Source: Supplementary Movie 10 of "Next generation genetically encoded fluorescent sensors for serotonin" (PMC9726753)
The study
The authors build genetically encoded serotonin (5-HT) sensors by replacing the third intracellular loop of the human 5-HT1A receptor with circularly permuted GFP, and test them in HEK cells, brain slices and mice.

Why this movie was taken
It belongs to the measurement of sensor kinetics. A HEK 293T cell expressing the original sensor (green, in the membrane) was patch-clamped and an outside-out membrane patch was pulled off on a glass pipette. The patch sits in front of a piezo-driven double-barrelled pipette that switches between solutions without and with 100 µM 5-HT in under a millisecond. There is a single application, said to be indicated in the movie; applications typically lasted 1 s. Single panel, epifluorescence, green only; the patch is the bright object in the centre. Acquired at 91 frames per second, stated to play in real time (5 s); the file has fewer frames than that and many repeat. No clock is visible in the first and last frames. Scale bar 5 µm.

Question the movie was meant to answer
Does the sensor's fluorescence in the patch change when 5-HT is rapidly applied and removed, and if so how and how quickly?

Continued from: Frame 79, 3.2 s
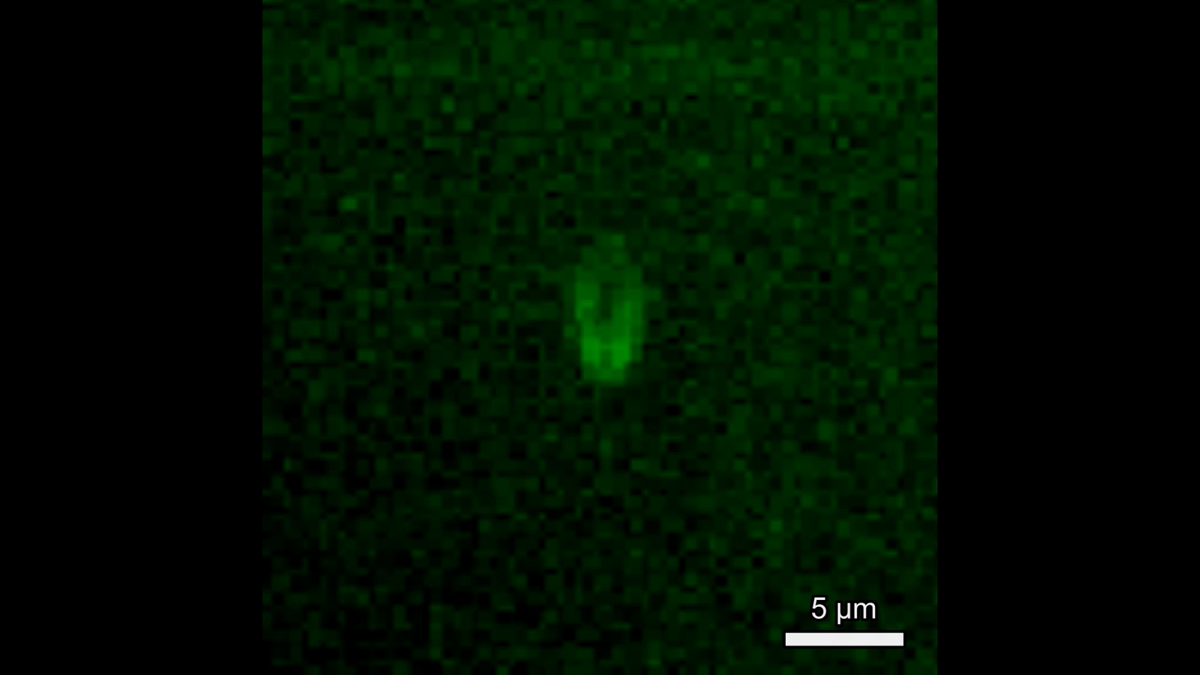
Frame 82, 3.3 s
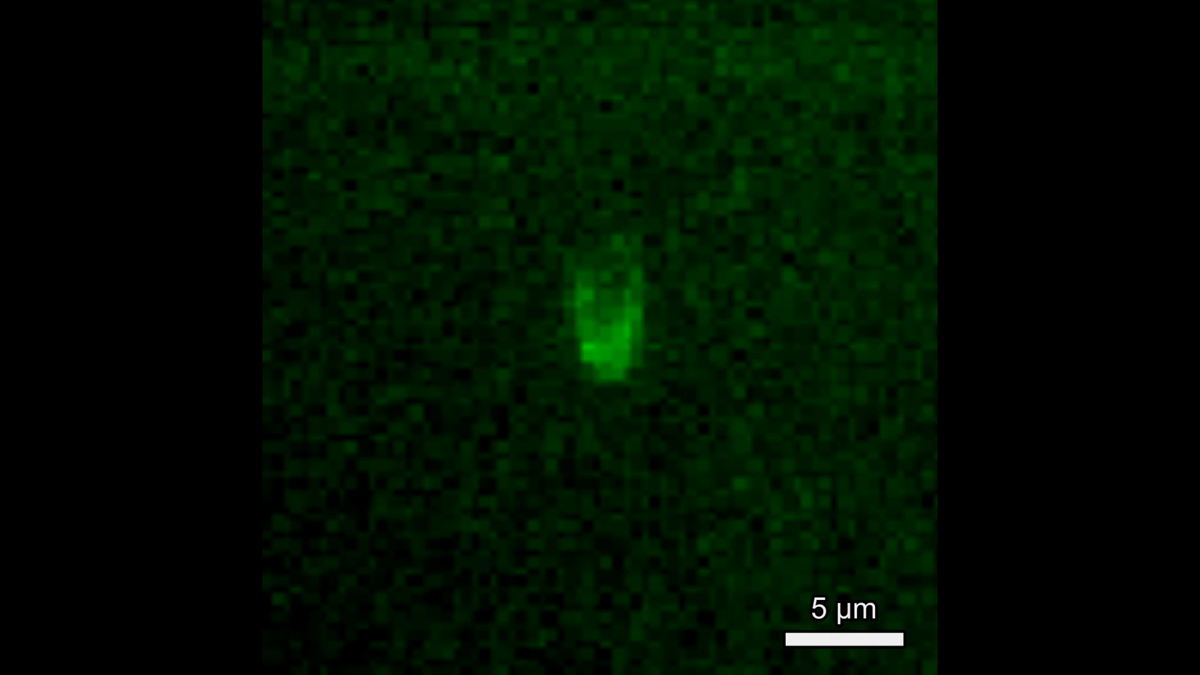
The sensors are still returning to their bright state: by 3.3 s the patch has risen from about half to a little over 60% of its baseline signal. The closed end and the side walls gain by similar amounts, and the step is several times larger than the flicker, so it is real recovery although it rests on one new exposure.

The return is clearly more gradual than the drop. Serotonin took the signal down by more than four fifths of its full fall between two neighbouring images, whereas about 0.2 s after the mark disappeared less than half of that loss has been made good. That is what unbinding would probably produce: each receptor loses its serotonin at a random moment, so the patch average climbs as more pockets empty and their GFPs relax. Nothing suggests that the closed end, which faces the washout stream most directly, clears first.

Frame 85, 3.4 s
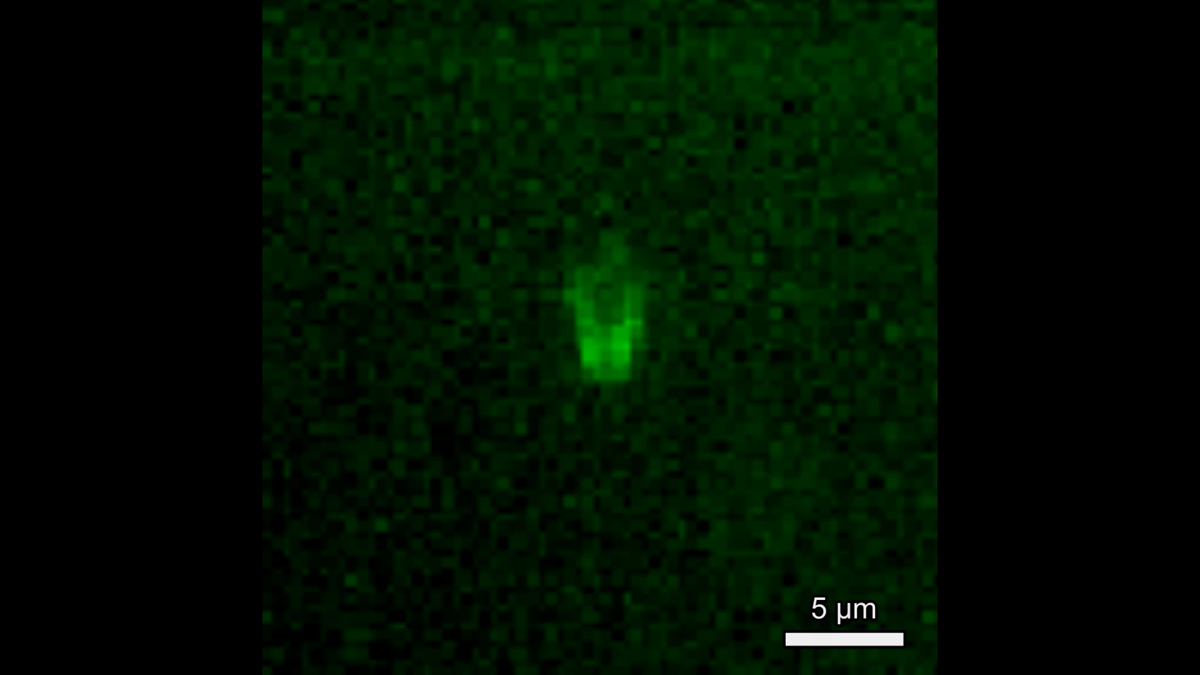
The sensors are still recovering, in shrinking steps: at 3.4 s, about 0.3 s after the 5-HT mark disappeared, the patch is at nearly 70% of its baseline signal, so about half of the loss caused by serotonin has been made good. The gain since 3.3 s is small but larger than usual flicker, and both the closed end and the side walls share in it.

Each step since washout has been smaller than the last. This slowing is what unbinding would probably produce, because fewer occupied receptors remain to release serotonin as time passes. It does not mean that recovery is nearly complete, since the patch is still well below the level it held before serotonin. About half of the responding sensors are therefore probably still bound, or have released their ligand but not yet relaxed; fluorescence alone cannot tell these two apart.

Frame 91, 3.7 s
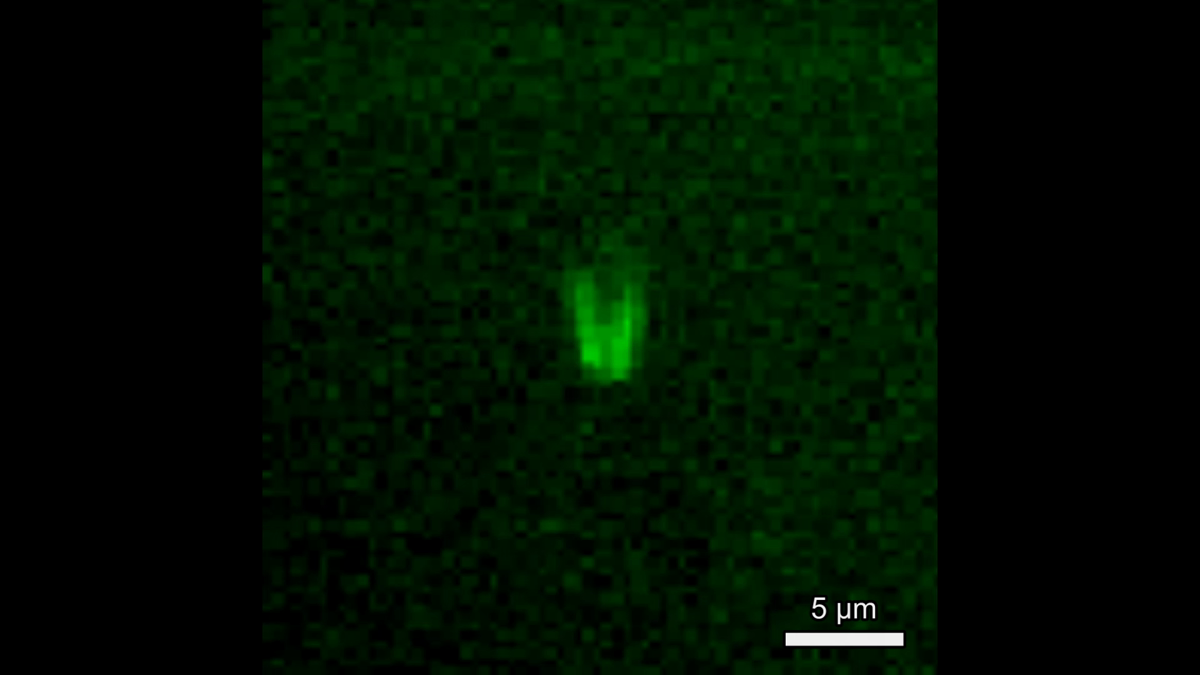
The sensors continue back toward their bright state: about 0.6 s after the 5-HT mark disappeared the patch has climbed through 75% at 3.5 s to nearly 80% of its baseline signal at 3.7 s, so about two thirds of the loss has been made good. The side walls again form continuous bright limbs joining the closed end, and both parts brighten.

Receptors that were still occupied are probably releasing serotonin, or their helices and GFP are relaxing slowly. Slow clearance from membrane against the glass is an unlikely cause, because the walls have recovered at least as large a fraction of their signal as the exposed closed end ever since washout began. The delay more likely belongs to the sensor itself. Recovery now spans several tenths of a second, far longer than the drop, which was nearly over within about 0.1 s.

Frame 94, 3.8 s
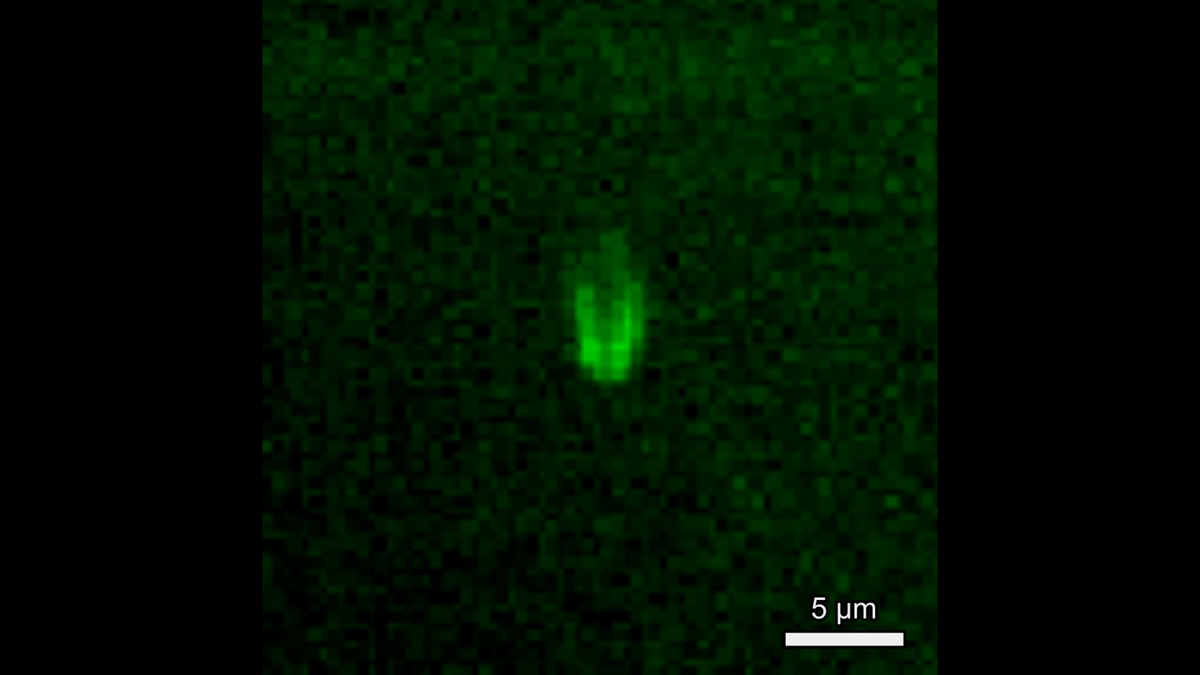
The sensors are still slowly returning: at 3.8 s, about 0.7 s after the 5-HT mark disappeared, the patch reaches a little over 80% of its baseline signal, so nearly three quarters of the loss has been made good. The step since 3.7 s is about as small as flicker, but it continues a rise that has not yet reversed in any new image since washout.

Most receptors have probably released their ligand and relaxed, and the shrinking steps fit a dwindling bound population. The remaining deficit is real. It could be sensors that are still occupied or slow to relax, or sensors lost to bleaching, but the flat baseline before serotonin gives little sign of bleaching, so further recovery is the better expectation. The patch keeps its cup shape and place, so the membrane has survived both solution switches.

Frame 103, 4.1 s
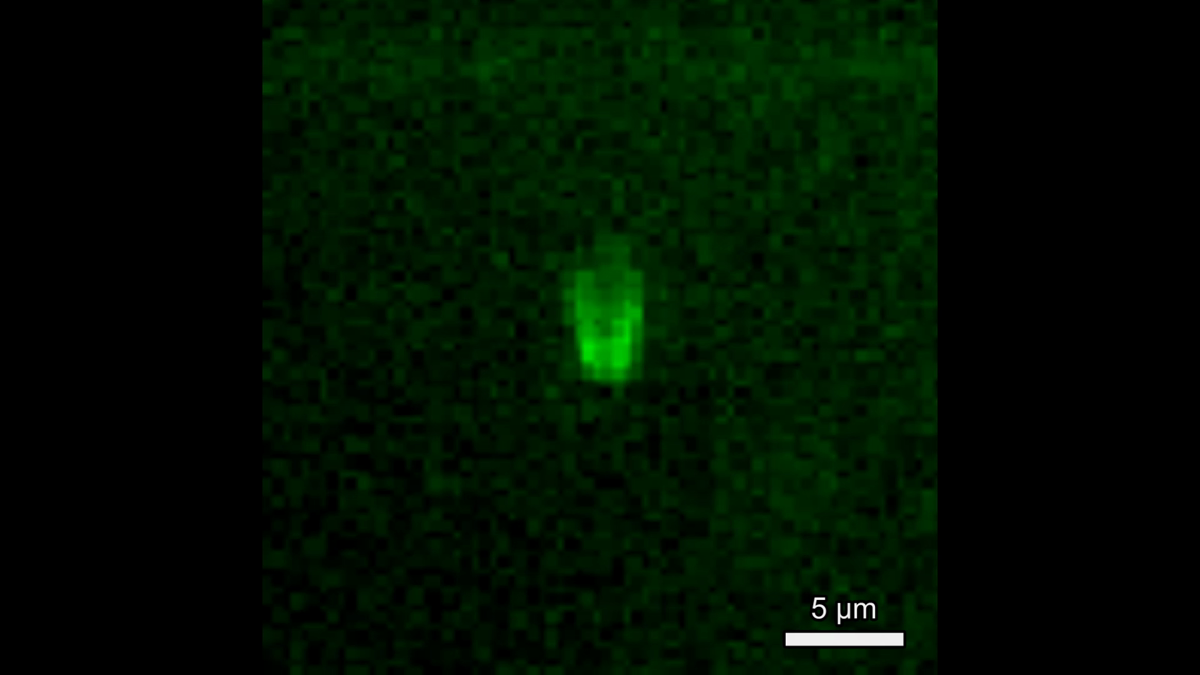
The sensors are still gaining brightness, but slowly: across three new exposures from 3.9 to 4.1 s the patch rises from about 84% to nearly 90% of its baseline signal. Each step is within flicker; the run of steps is not. The closed end and the side walls take part, and the dim interior fills as well.

About 1.0 s after the 5-HT mark disappeared, more than four fifths of the loss has therefore been made good. Most pockets have probably emptied and their GFPs relaxed, while the last occupied or slowly relaxing sensors still add a little. The signal does not sag under continued illumination, so the bright state is stable and the remaining deficit of about a tenth is not growing, as ongoing bleaching would make it do.

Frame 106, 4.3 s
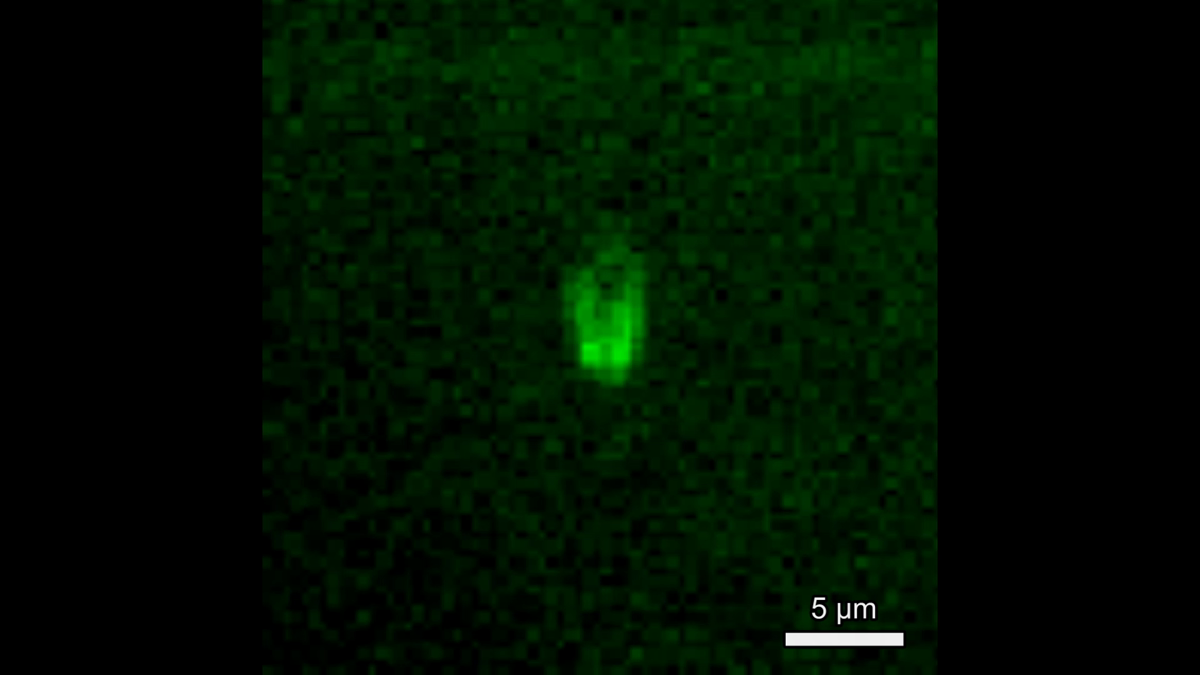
The sensors stay bright but slightly short of their starting level: at 4.3 s, about 1.2 s after the 5-HT mark disappeared, the patch is at about 90% of its baseline signal, much as at 4.1 s. The side walls are nearer to their baseline than the closed end, and the dimmer interior is flicker.

The main phase of unbinding and relaxation is therefore probably almost over. The missing tenth could be a minority of receptors that are still bound or relax slowly, or a small lasting loss; one image cannot tell which. There is no sign that a large fraction became trapped in a dim, long-lived bound or desensitised state. Most of the receptor-GFP population has probably reset and could respond again, but with a single application this movie cannot test that.

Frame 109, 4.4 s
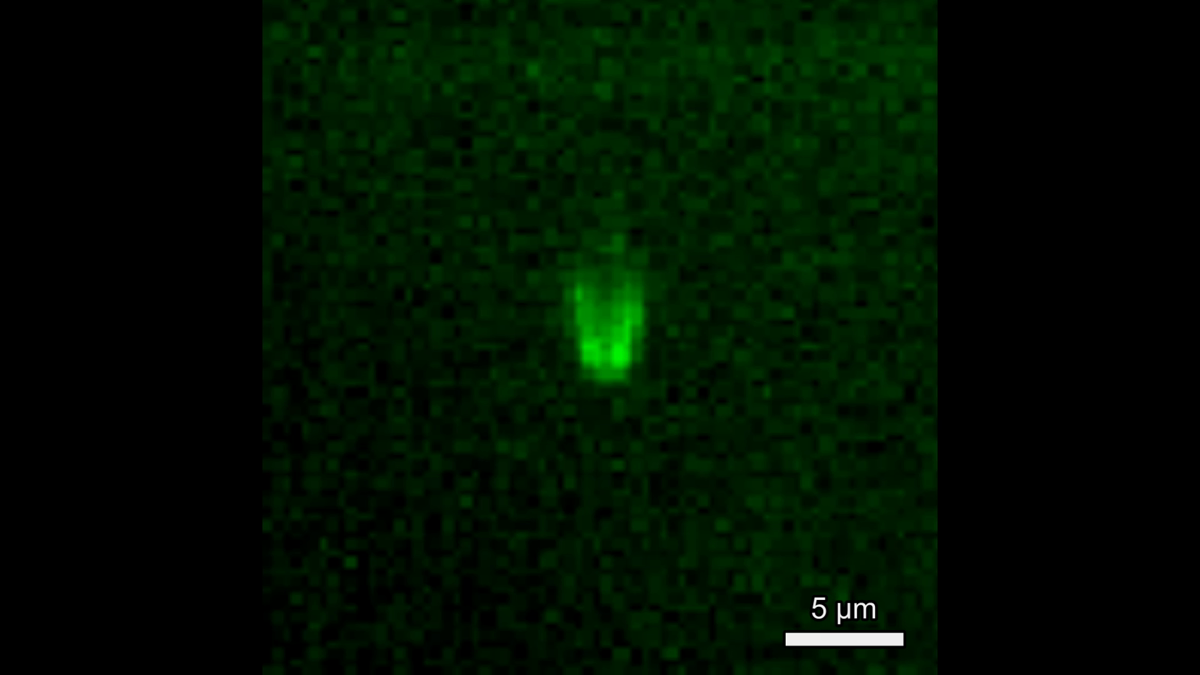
The sensors hold at about 90% of their baseline signal about 1.3 s after the 5-HT mark disappeared. In the one new exposure, at 4.4 s, the closed end and side walls are about as bright as at 4.3 s, while the interior and the faint membrane toward the open end show only the same shifting flicker as before. Neither further recovery nor loss of signal can be seen over this short interval.

Recovery in an excised patch says something about mechanism. The membrane has been cut off from the cell, so its sensors dimmed and largely recovered without vesicle recycling, new receptor synthesis or an intact cytoplasm. Both directions of the response therefore probably lie in the receptor-GFP protein itself, as serotonin enters and leaves its pocket. Membrane-attached G proteins may remain in the patch and cannot be excluded as an influence, although in comparable sensors the bulky GFP in this loop is thought to hinder coupling to them (PMC6747460).

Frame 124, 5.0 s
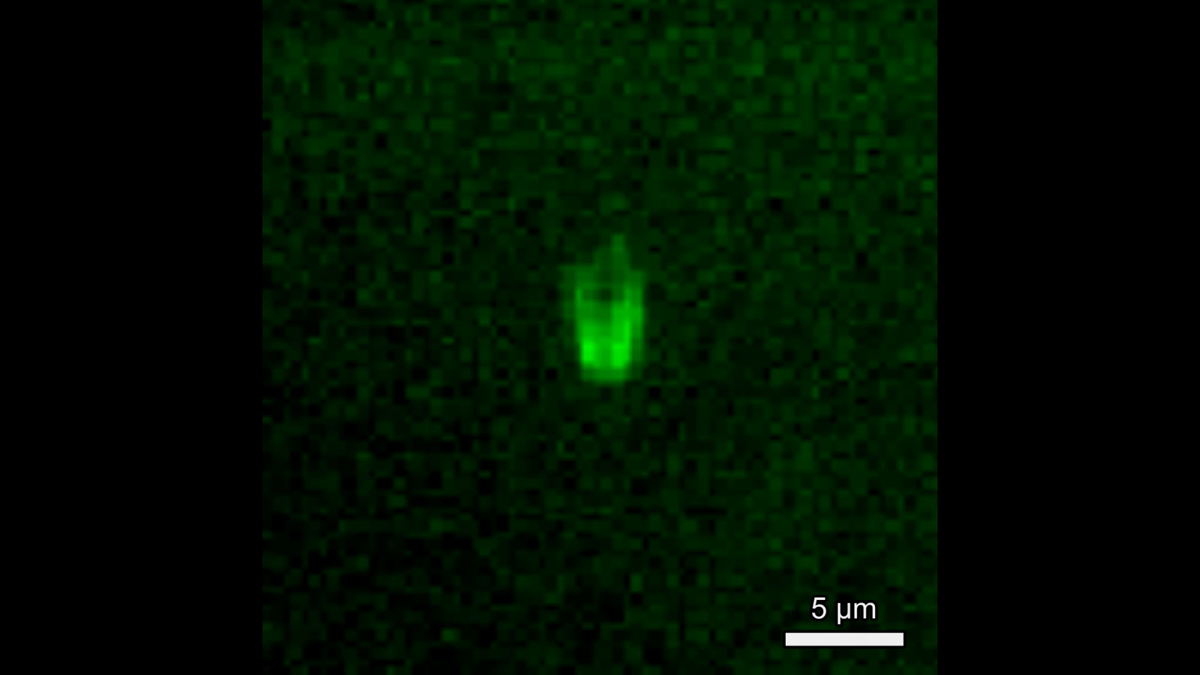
The sensors creep further toward their starting level by the end of the recording, about 1.9 s after the 5-HT mark disappeared. Across five new exposures from 4.5 to 5.0 s the patch rises from a little under 90% to about 95% of its baseline signal, so a slow tail of recovery is likely, though each step is within flicker. Some receptors are probably still releasing serotonin or relaxing. The faint membrane toward the open end came and went earlier and marks no separate event.

The patch thus answers the question. Serotonin dims the sensors to about a third of their signal, mostly within one image gap of about 0.12 s and fully by the next image, and the dimming holds while ligand is present. Washout brings the signal back with a time constant of roughly 0.4 s: about half of the loss is made good after 0.3 s and three quarters after 0.7 s, with a slower remainder. Probably, rapid binding at 100 µM drives the GFP into its dim state, while return waits on unbinding and relaxation. Onset is too fast for this image rate and needs the full-rate trace.

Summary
The sensor is a 5-HT1A receptor carrying circularly permuted GFP in place of its third intracellular loop, so serotonin binding outside can change fluorescence on the other face of the membrane. Unbound sensors glowed steadily until 1.9 s, varying by only about 2% and without visible bleaching. With 5-HT marked from 2.0 s, the patch fell at once to a little under half of its baseline signal, reached about a third by 2.1 s, and held that plateau until the mark vanished at 3.0–3.1 s. Binding probably shifted the helices and put the GFP chromophore in a dimmer environment. On washout the same membrane brightened again, in steps that shrank with time: about half of baseline at 3.2 s, nearly 70% at 3.4 s, a little over 80% at 3.8 s, about 90% at 4.1–4.4 s and about 95% at 5.0 s. The closed end and side walls fell and recovered together, and the cup stayed in place throughout.

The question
Yes: serotonin dims the sensors by about two thirds, and removing it largely restores them. Onset is fast: more than four fifths of the drop is present in the first marked image, no more than about 0.12 s after the last bright one, and the rest by the next image. If onset is a single exponential, its time constant is below about 0.1 s, and the true value could be much shorter. Recovery is slower and can be followed: its main phase has a time constant of roughly 0.4 s, with half of the loss made good about 0.3 s after the mark vanished and a small, slower remainder. At 5.0 s the patch is still about 5% short of baseline and seems to be rising. The exact onset kinetics, and whether a small deficit lasts, need the full-rate and longer intensity trace.

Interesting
First, recovery is several times slower than onset and probably has a late tail. Serotonin release or helix relaxation could limit it. Ligand trapped near the glass looks less likely, because the side walls recover at least as early as the exposed closed end. I am confident of the asymmetry, fairly confident of the tail, and unsure of the cause. Varying 5-HT concentration should change onset rate but not recovery if unbinding limits it; open-tip or dye exchange controls would time local clearance.

Second, the patch still glows at about a third of its baseline signal in 100 µM. Bound sensors may remain partly fluorescent, or some may be unresponsive or inaccessible. The equal fractional dimming of tip and walls argues against membrane along the glass being specially shielded. The glow is clear; its source is not. A saturating dose series and a binding-dead mutant would help.

Third, the response works in membrane cut from its cell, so an intact cytoplasm and receptor trafficking are not needed. I am fairly sure of this. Retained G proteins could still tune affinity or recovery, although in comparable sensors the GFP in this loop is thought to hinder coupling (PMC6747460). Repeating the test with GTPγS or apyrase in the pipette, or in G-protein-deficient cells, would show whether they do.

